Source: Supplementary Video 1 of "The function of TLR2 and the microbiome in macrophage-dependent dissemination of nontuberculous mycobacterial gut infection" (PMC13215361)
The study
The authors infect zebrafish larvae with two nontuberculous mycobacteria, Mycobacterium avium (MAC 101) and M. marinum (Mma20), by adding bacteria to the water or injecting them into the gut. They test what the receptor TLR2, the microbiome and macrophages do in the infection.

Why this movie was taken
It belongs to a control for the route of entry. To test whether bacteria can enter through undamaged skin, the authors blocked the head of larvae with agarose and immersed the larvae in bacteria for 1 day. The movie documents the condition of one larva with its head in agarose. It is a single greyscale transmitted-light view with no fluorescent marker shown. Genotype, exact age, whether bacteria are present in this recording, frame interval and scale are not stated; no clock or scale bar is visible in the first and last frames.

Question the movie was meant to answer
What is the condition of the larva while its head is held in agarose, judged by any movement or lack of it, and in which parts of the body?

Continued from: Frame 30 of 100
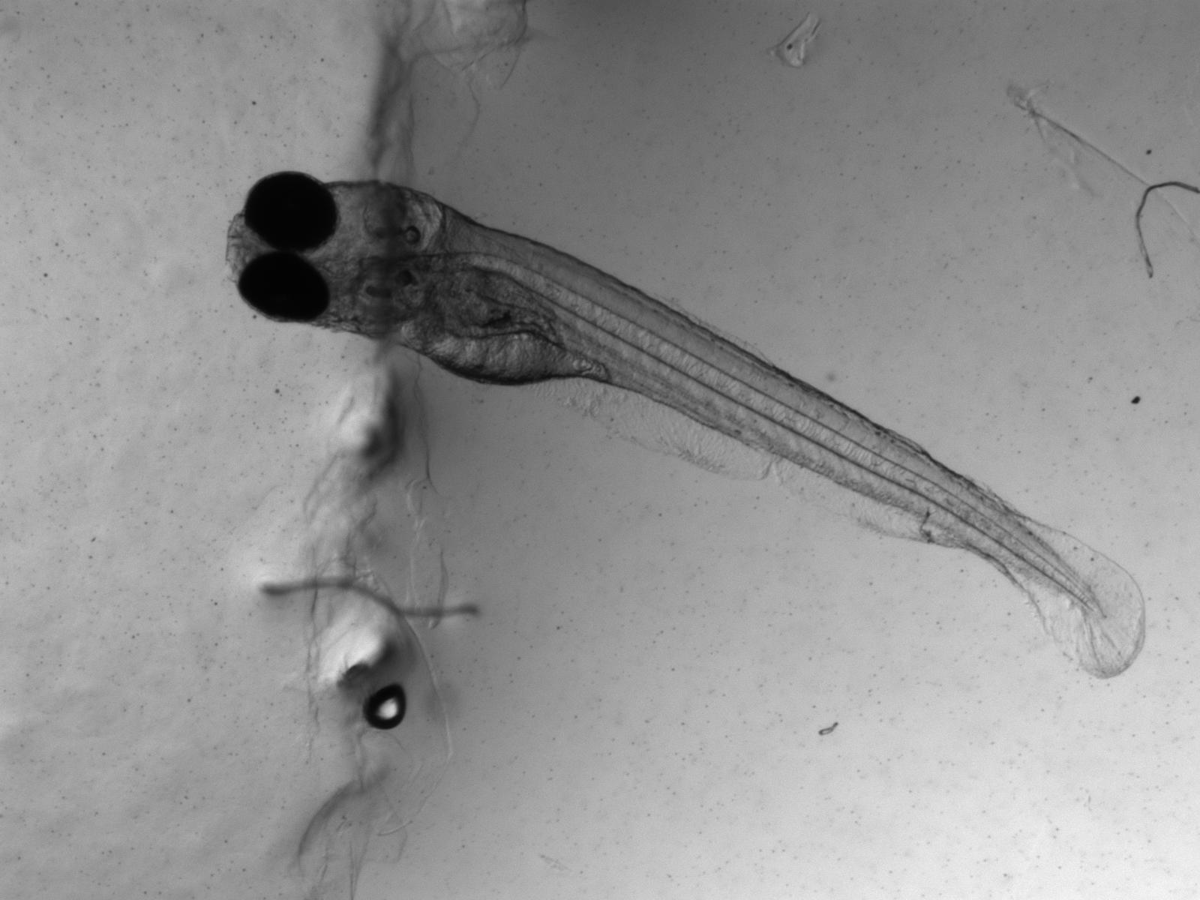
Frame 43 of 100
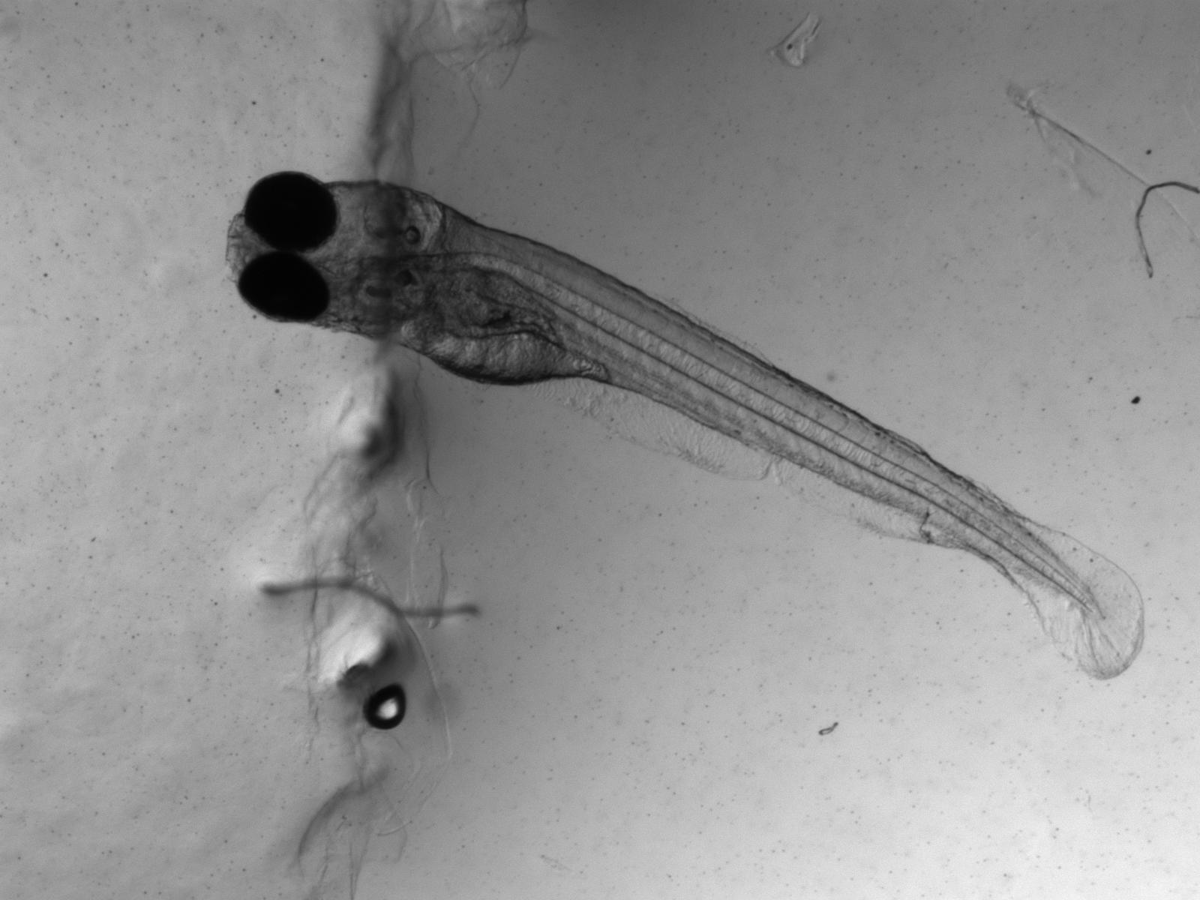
The larva makes another small movement in this interval. At frame 36, and again more weakly at 38, the flank at the pectoral fin base darkens for a single frame, as it would if the fin flicked out and back. In other zebrafish larvae these fins beat at about 30 times a second (PMC4097112), so a stroke confined to one frame is plausible. The rear trunk and tail tip shift a trace toward the dorsal side at the same time, interrupting a slow ventral creep that resumes by about frame 40.

The earlier swing is therefore not a single isolated event. The motor circuits issue brief commands separated by rest, and these engage the fin more clearly than the trunk. The larva may be resting or only lightly anaesthetised; deep anaesthesia fits poorly with spontaneous flicks.

The heart keeps its rhythm, brightening at frames 32, 35, 38 and 42, and flickering blood-cell contrast still marks the trunk vessels. The gut shows no travelling contraction. The eyes stay fixed, the trunk translucent and the fin outline broadly intact.

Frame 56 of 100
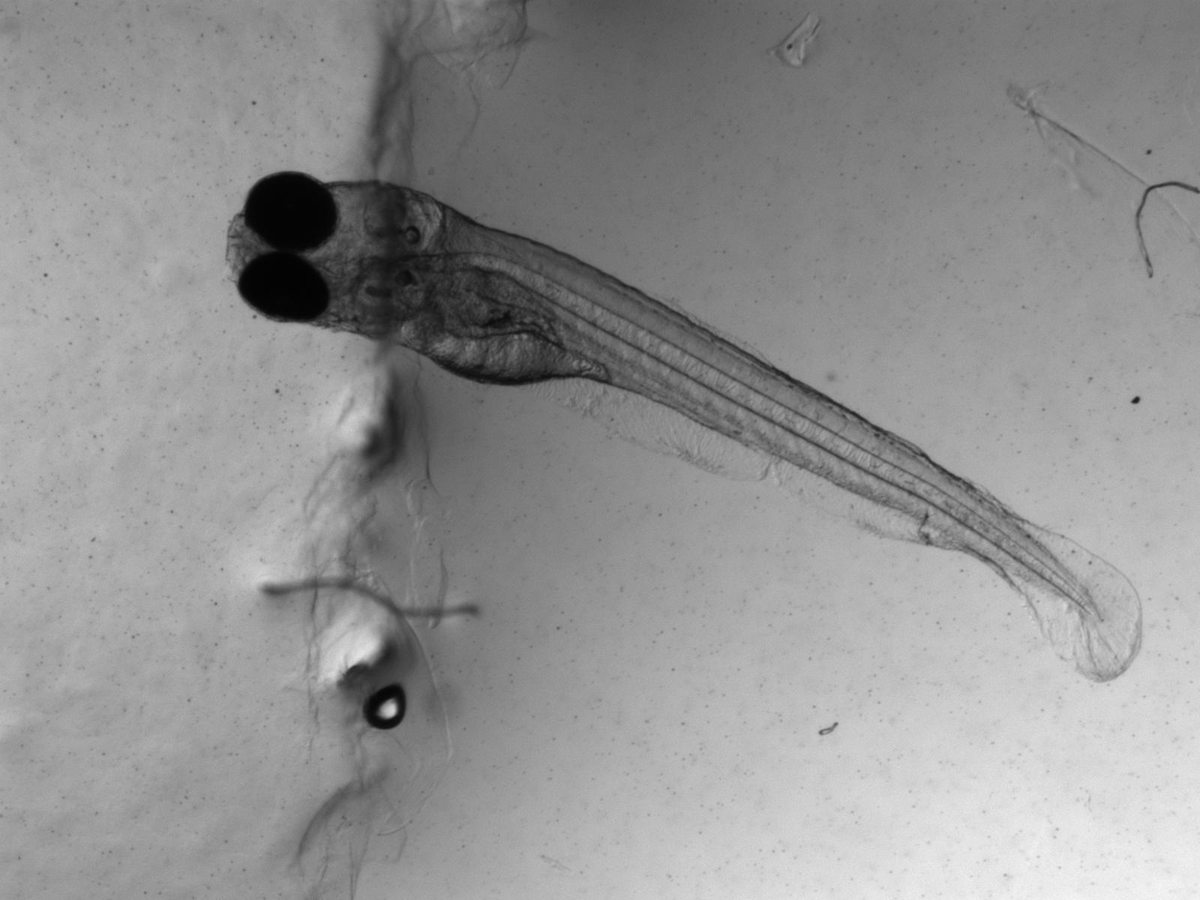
The larva's tail twitches again. The tip first creeps ventrally to its starting line by frame 46. At frames 47 and 48 it then swings toward the dorsal side by about 0.3% of body length, and by frame 50 it has returned. The shift fades from the tail through the middle and front trunk while the eyes stay still, the same pattern as the larger earlier swing at roughly a quarter of its size.

The quick departure and slowing return resemble a muscle contraction followed by recoil. The pectoral fin base shows only a faint change this time, without the clear dark band of a flick, so the trunk appears to act mostly alone and a small water disturbance is harder to exclude. No travelling bend follows, so this is not swimming.

After the twitch the tail does not stop at its original line but creeps slowly past it toward the ventral side. The heart continues to beat beneath the gel edge, with bright phases at frames 46, 49 and 53. The gut shows no travelling contraction, and the muscle stays translucent.

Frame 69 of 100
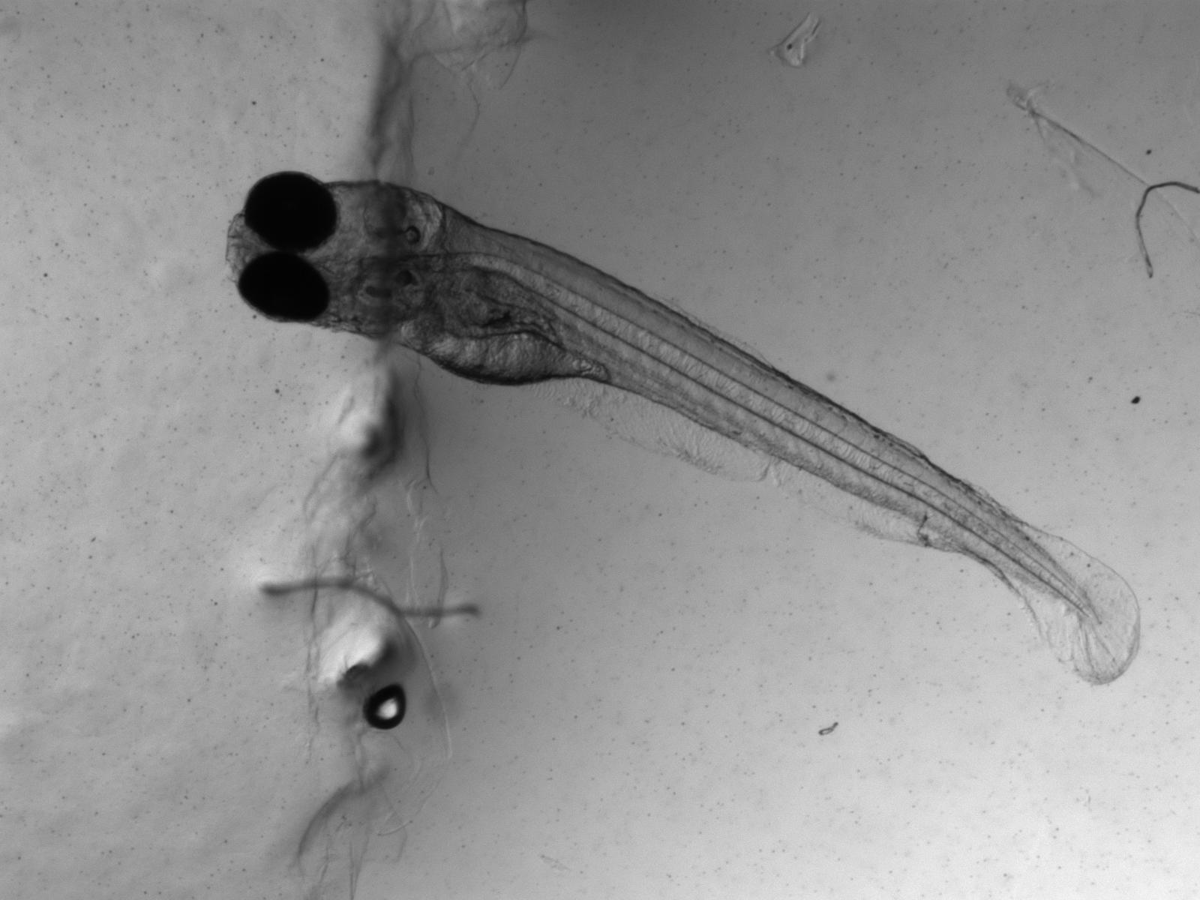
The larva's trunk and fin muscles are quiet in this interval: no stroke interrupts the slow creep of the tail, which carries the tip about 0.3% of body length further toward the ventral side. The eyes and the trunk beside the gel hold their places, and the pectoral fin region shows no flick.

The persistence of this creep is informative. Elastic recoil of the notochord should bring the tail back to its starting line and stop, yet the tip has passed that line, so recoil alone is not enough. A slow change in muscle tone, gradual sagging of the relaxed tail, or very slow water movement could each contribute, and the shift is too small to choose between them.

Stillness of the body does not mean failing circulation. The heart brightens at frames 57, 60, 64 and 67, and moving blood cells still mark the aorta, vein and intersegmental vessels. The larva is therefore alive but motionless here. The gut shows no travelling contraction.

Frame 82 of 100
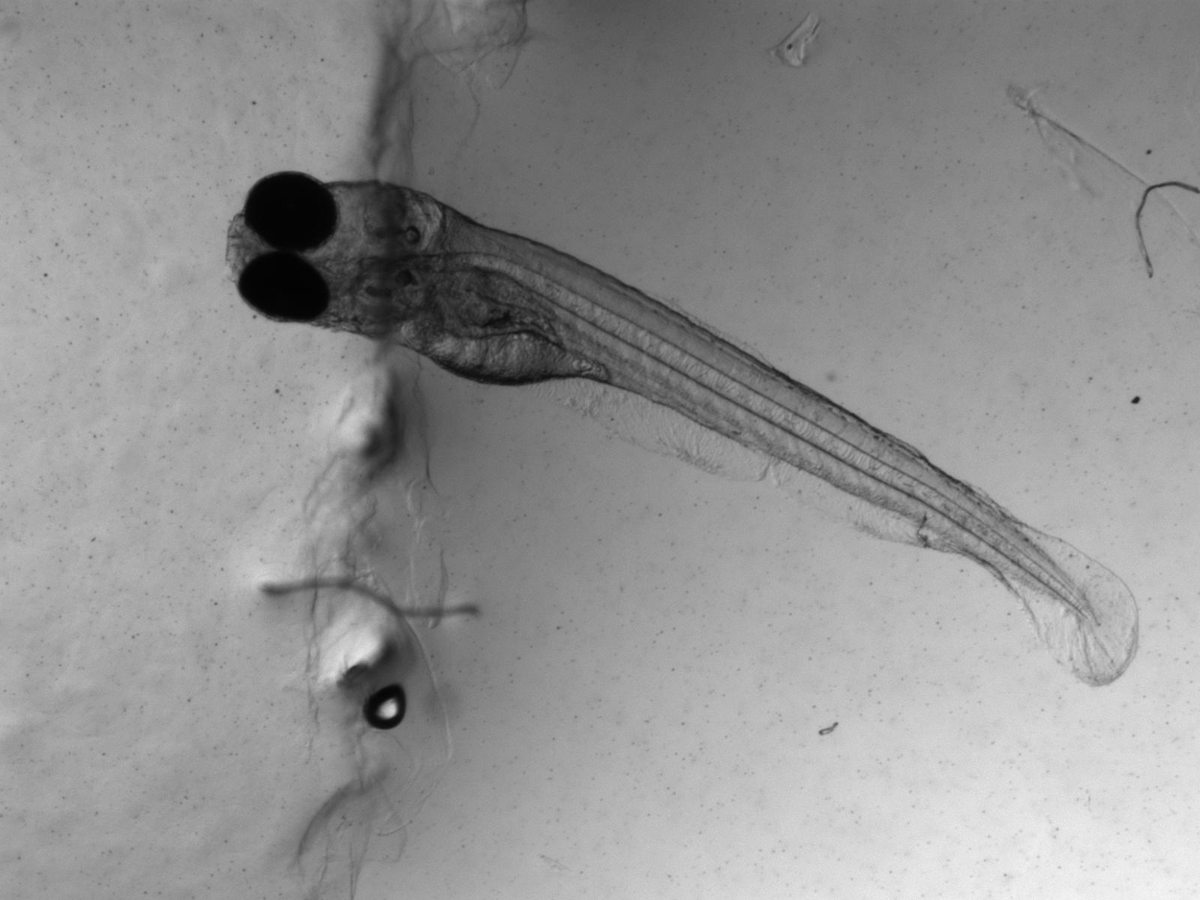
The larva still makes no swimming movement, but its tail is not quite stationary. The tip creeps about 0.2% of body length further toward the ventral side, pausing through the middle of the interval and picking up again from about frame 80. The pectoral fin region stays quiet and the eyes remain anchored in the gel.

A creep that slows and then resumes is hard to credit to passive recoil of the notochord, which should only fade. Slow change in muscle tone, sagging or weak drift remain possible, and none of them needs a discrete command from the spinal cord.

The heart keeps the same three-to-four-frame rhythm, with bright phases at frames 70, 74, 77 and 80. Its steadiness during a long motor rest shows that the lack of swimming does not reflect a failing heart. A larval heart normally beats about three times a second at 28 °C (PMC7005164); if that holds here, the interval spans only about four seconds. The gut shows no travelling contraction. The trunk remains translucent and the fin outline broadly intact.

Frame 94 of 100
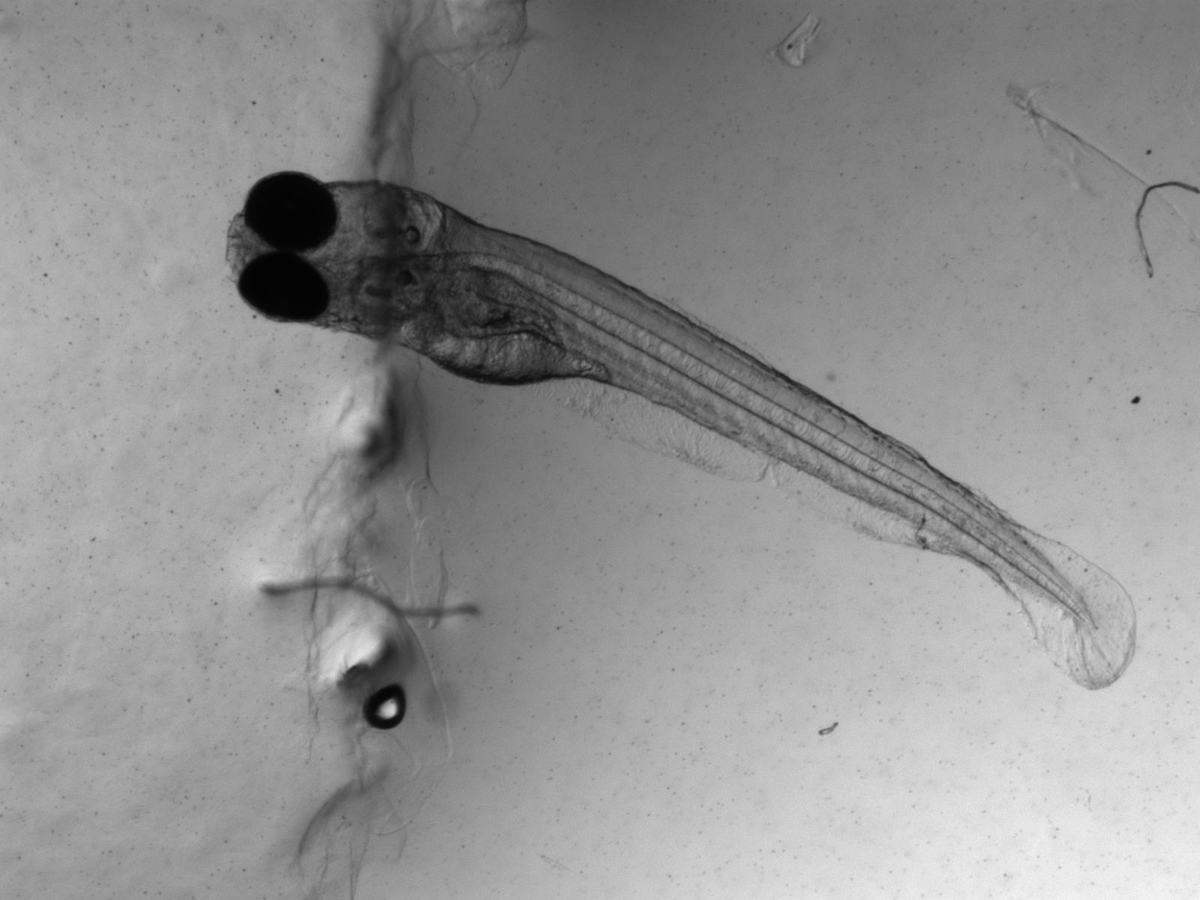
The larva's tail keeps bending slowly toward the ventral side, with one small interruption. At frames 88 and 89 the tip steps back dorsally by less than 0.1% of body length and the front trunk shifts faintly with it. The ventral movement then resumes and runs faster than before, adding about a quarter of a percent of body length by frame 94. The fin folds also look a little different, so the tail may be rolling as well as deflecting.

A brief step that reaches the front trunk resembles a very weak version of the earlier twitches. The pectoral fin base shows no clear flick, however, so muscle activity is only a possibility. The faster creep afterwards is not what passive recoil of the notochord would do. A slow increase in muscle tone on one side or a water disturbance could produce it. There is no travelling bend, so this is not swimming.

The heart goes on beating, with bright phases near frames 83, 87, 90 and 94. The gut shows no travelling contraction, and the trunk stays translucent.

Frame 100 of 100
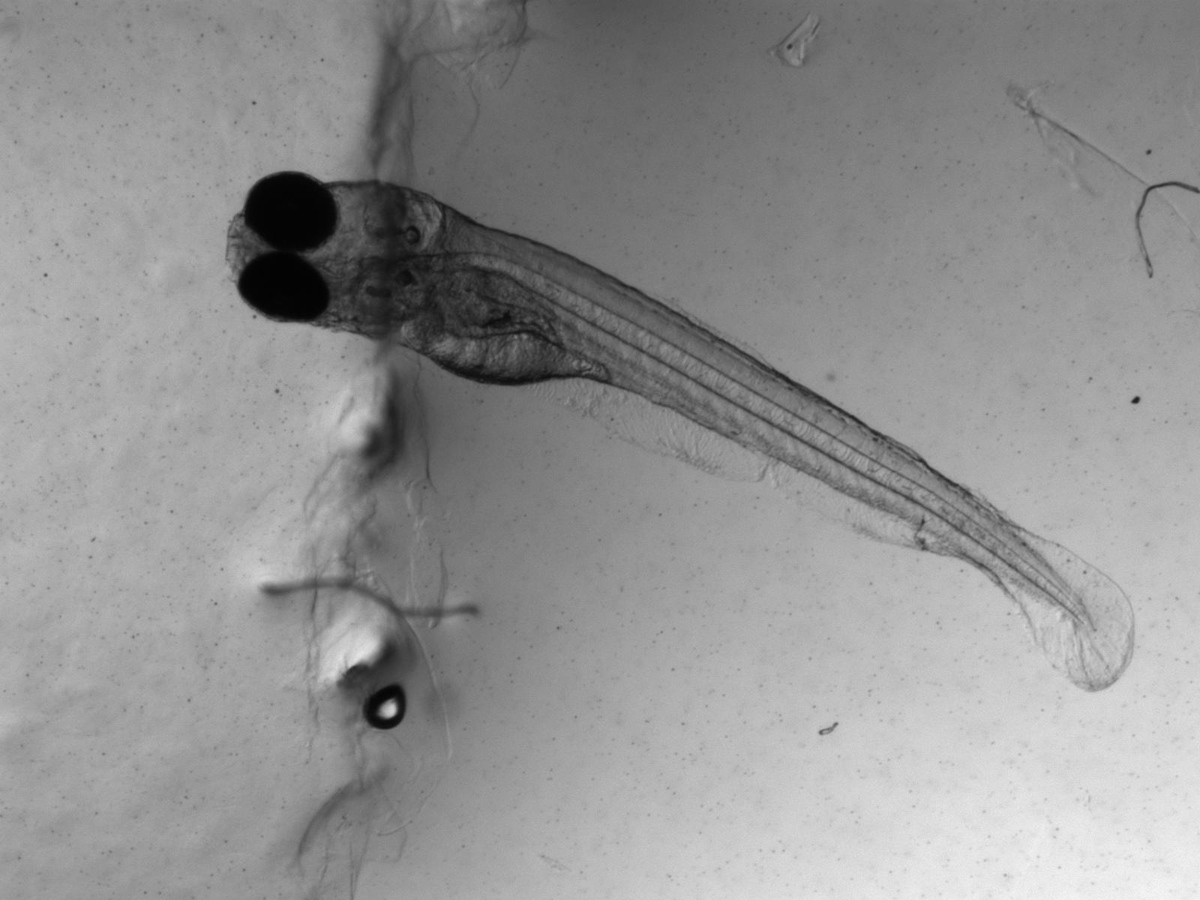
The larva ends the recording alive but not swimming. Its fin tip and the end of the notochord move steadily further toward the ventral side, by about 0.2% of body length, without a return stroke, while the eyes stay put. A twitch would normally spring back, so this looks more like passive drift, sagging or a slow change in muscle tone.

The heart is still beating, bright at frames 97 and 100, and passing blood cells still mark the aorta, vein and intersegmental vessels. Over the whole movie it completes about 29 cycles without a visible pause, assuming no beats fall between frames. The motor system adds brief episodes to this: pectoral fin flicks with small tail shifts at frames 5–6, 23–26 and 36–38, and a tail twitch at 47–50. Motor output is therefore weak and intermittent rather than absent, as in rest or light anaesthesia.

The gut shows no travelling contraction. The translucent muscle and broadly intact fin show no gross tissue breakdown, but they cannot establish a sealed epidermis.

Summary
Agarose encloses the larva's snout and eyes, probably closing the mouth route to the gut, while the trunk and tail keep their epidermis exposed to water. The larva lives through the recording. Its heart, beneath the gel edge between eye and belly, beats throughout: two neighbouring spots brighten and darken in opposite phase every three or four frames, for about 29 cycles. Blood circulates along the trunk to the tail tip. Flickering contrast from blood cells marks the dorsal aorta, the vein and the ladder of intersegmental vessels, and in the rear vein it shifts toward the head.

The larva does not swim, but it moves in brief episodes. The pectoral fin region flicks at frames 6, 23, 25, 36 and 38, each episode with a small dorsal shift of the tail. The largest, at 23–26, moves the tail tip by about 1% of body length, and it has mostly returned by frame 30. A smaller tail twitch follows at 47–50 and perhaps a very weak one at 88–89. From about frame 50 the tail also creeps ventrally, by about 1.2% of body length, faster toward the end and with some roll. The eyes stay fixed throughout.

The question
The movie shows a living larva with a beating heart and flowing blood, held by the head and mostly at rest. The eyes do not move. The throat and front trunk are nudged only during the strongest twitch, whereas the pectoral fin region, rear trunk and tail move intermittently. The pairing of fin flicks with tail shifts makes muscle activity the best explanation for the episodes at 5–6, 23–26 and 36–38; the slow ventral creep remains unexplained. None of this is swimming. Deep anaesthesia is unlikely, but rest and light anaesthesia cannot be separated.

The muscle stays translucent, with no gross breakdown, and the gut shows no travelling contraction. The frame interval is unknown, so the heart rate cannot be given, and faster beating could be undersampled. At the rate of about 197 beats per minute reported for zebrafish at 28 °C (PMC7005164), the movie would last roughly nine seconds. It does not test epidermal sealing, bacterial entry or condition over the full day.

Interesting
The fin flicks may be respiratory. In larvae the skin takes up most oxygen, the pectoral fins stir the water beside the body, and low oxygen increases bouts of fin movement (PMC4097112). Blocking the mouth and possibly the gill openings with gel might raise that demand. This is a guess from a few flicks. Counting them in free and gel-held larvae at controlled oxygen would test it.

The larva's body appears twisted: both eyes face the viewer, whereas the tail is seen largely from the side. Slow untwisting might contribute to the ventral creep and roll, although recoil alone would not speed up late. Tracking larvae freed from the gel, with tracer beads to reveal water flow, would test this.

The ventral fin fold has an uneven margin, and a small dark spot on the rear ventral trunk moves with the body, so it is attached. These could be normal anatomy, adhering debris or minor skin damage, which would matter for a skin-entry control. Confidence is low. Brief immersion in a fluorescent dextran, with deliberately wounded larvae as controls, would reveal leaks.

